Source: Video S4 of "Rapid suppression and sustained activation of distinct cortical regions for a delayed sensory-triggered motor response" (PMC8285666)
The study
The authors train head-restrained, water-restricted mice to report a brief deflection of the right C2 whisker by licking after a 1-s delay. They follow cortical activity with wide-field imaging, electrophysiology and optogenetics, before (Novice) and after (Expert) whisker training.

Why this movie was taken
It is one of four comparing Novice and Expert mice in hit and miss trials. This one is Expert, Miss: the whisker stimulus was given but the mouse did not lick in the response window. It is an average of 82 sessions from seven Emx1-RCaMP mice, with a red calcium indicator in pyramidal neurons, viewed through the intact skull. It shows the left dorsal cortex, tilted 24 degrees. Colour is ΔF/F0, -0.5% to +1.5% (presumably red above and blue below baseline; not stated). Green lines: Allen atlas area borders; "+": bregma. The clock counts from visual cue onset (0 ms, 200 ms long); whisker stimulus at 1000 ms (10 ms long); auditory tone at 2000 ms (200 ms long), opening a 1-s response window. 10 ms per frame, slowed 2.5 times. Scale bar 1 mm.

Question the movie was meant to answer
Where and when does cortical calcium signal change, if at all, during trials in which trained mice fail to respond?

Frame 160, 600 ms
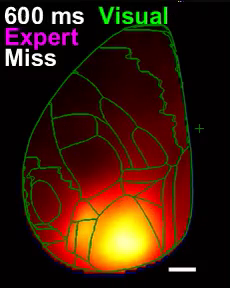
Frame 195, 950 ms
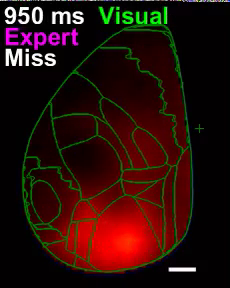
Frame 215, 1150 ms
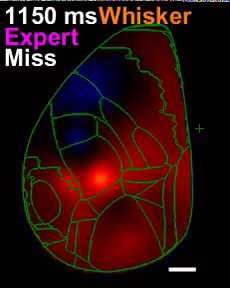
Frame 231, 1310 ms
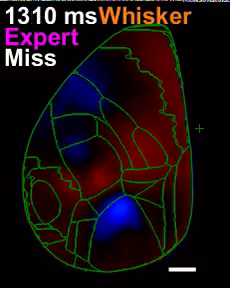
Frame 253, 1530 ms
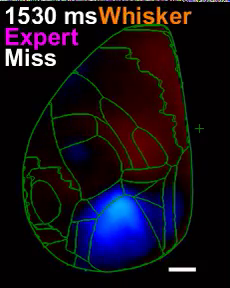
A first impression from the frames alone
Whisker input pulls orofacial cortex below baseline although no lick follows. Frames: after the C2 and secondary somatosensory patches light up, mouth cortex and adjoining lateral motor cortex go negative from about 1120 ms, are deepest around 1180-1260 ms, and are nearly back by about 1500 ms. Nothing was planned or withheld in an obvious way on these trials. Established: in other work whisker deflection lowers firing in tongue-jaw motor cortex of trained mice. Inference: the dip may be a learned brake that sensory input engages automatically, whose strength rather than presence marks a used stimulus. The earlier notes say it is only about a third as deep as in Expert hits. If so, a weak brake would be an unexpected companion of a missed response, since misses might naively be expected to show too much suppression. Withdrawn thalamic drive, local inhibition or stopped mouth movement could each cause it.

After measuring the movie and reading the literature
Missed whisker touches still quieten trained mouth cortex
In trained mice that fail to lick after a whisker touch, the brain's mouth area still falls briefly below baseline, less deeply than on successful trials in the imaging, and the source paper already plots this and states that the effect is smaller.

The movie cannot show why the dip happens: it is one average, with no single trials, thalamic recording or whisker-cortex inactivation. What it shows is clear. When trained mice are touched on a whisker and fail to lick, mouth-related cortex still goes briefly quiet. Lateral motor and mouth somatosensory cortex cross below baseline about 130 ms after the touch and largely recover by 400-500 ms. Across the orofacial field, 433 of 434 image blocks fall and 410 fall further than anything in the quiet baseline or the decay after the visual cue. Neighbouring blocks are correlated, so this measures extent, not sample size. The signal starts slightly raised, so only 337 blocks end clearly below zero.

Of the three other imaging movies, one repeats it clearly: Expert Hit, deeper in 424 of 434 blocks, with misses at a median 0.39 of hits. The novice averages show only weak falls, beyond both nulls in 8 and 4 blocks, despite larger whisker-cortex responses. Learning therefore strengthens the dip, though a faint version exists before it. These are conditions in the same seven mice, not repeats.

Blood flow is unlikely: tdTomato fluorescence lacks the sharp dip in hits, and neurons fire less on misses; no tdTomato miss panel was found. Mouth movement is unlikely: jaw and tongue speeds are flat on misses, and the field survives in hits without jaw movement. Trials without a touch drift slowly instead. Thalamic withdrawal and local inhibition remain undecided.

The source paper already reports this. It states that the deactivation was diminished on misses, plots it with statistics in Fig S6D and E and shows the miss map in Fig S2C. The learned brake on licking is also its own proposal. A follow-up shows putative inhibitory and excitatory units falling together.

The reader's sharper idea, a weak brake on missed trials, is only partly supported. Calcium is weaker over much of the field. But firing in tongue-jaw motor cortex falls to about -0.6 Hz in hits and misses alike, with no significant difference until after 100 ms, when hits rebound higher. That is one published panel; equality is not proven, and the wider field was not probed. Two results also sit against a simple brake: quiet hits show no marked novice-expert spiking difference in that area, and another study found that silencing mouth sensory cortex increased licking.

The finding is real and strengthened by training, but already in print.

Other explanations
1. Haemodynamics, about 5%. Against: expert tdTomato mice lack the sharp dip in hits and subtraction keeps it; spikes dip. Untested: no tdTomato miss panel found.
2. Stopped mouth movement, about 8%. Against: mean jaw and tongue speeds flat and near zero on misses (S1C; electrophysiology mice, not the imaged ones); the blue field survives in expert hits chosen for no jaw movement in the delay (Fig 6A). For: whisker speed before the stimulus is slightly higher on misses, and small mouth movements are not excluded.
3. Return from a raised pre-whisker level, or decay after the visual cue, below 10% as main cause. For: Expert Miss starts raised (MOp +0.03, nose patch +0.04%). Against: the fall passes zero, reverses within about 0.3 s in MOp, and beats the cue-decay null in most blocks.
4. Untrained surround suppression, about 10% as main cause. For: weak novice falls. Against: larger C2 with far smaller falls in novices. May be the seed that learning enlarges.
5. Simple scaling with C2. For: C2 on misses is 68% of hits. Against: dips are about 0.4 of hits and the relation fails between novice and expert.
6. Pooling of withheld and undetected trials: cannot be told from averages.
7. Withdrawn thalamic drive versus local inhibition: cannot be told; a fall in fast-spiking units argues against a simple rise in fast-spiking inhibition.

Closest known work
Nearest: PMC8285666 (source, opened): the same dip, trial type and data, with statistics and spiking. Nothing about the dip itself is left as new; only the unstated reading of Fig 5E (equal first dip in firing, different rebound).
PMC9187120 (opened): same group and recordings. Regular- and fast-spiking tjM1 units both fall after the whisker in experts (-0.6, -1.5 Hz); reduced thalamic or long-range input offered as one possibility. No hit/miss split at whisker time in passages read.
PMC6859494 (opened): whisker detection without delay; tjM1 encodes licking. The source says tjM1 was activated, not suppressed, there.
PMC13313688 (opened): inactivating tjS1 increased licking in the no-reward context, against reading low tjS1 activity as a brake.
PMC13346651 (opened): cites the source; no tjM1 suppression in passages read.

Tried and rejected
Not runnable: trial-by-trial grading, equivalence test, per-mouse repeat, tdTomato misses, C2 inactivation. The deposited data were not available here.
Run: cue-decay and baseline nulls, block counts, medial control, duplicate and jump check. Pure artefact, drift and C2 scaling rejected as main cause. Haemodynamics and jaw movement judged unlikely from S3, S1C and Fig 6A. 'About a third as deep' revised to about 0.4. My earlier '2.5 to 5 times Novice Miss' was wrong: it is 2.7 (MOp) to 5.9 (SSp-m) in regions and 3.3-4.3 for the field mean. Four searches found no independent report of this dip on misses.

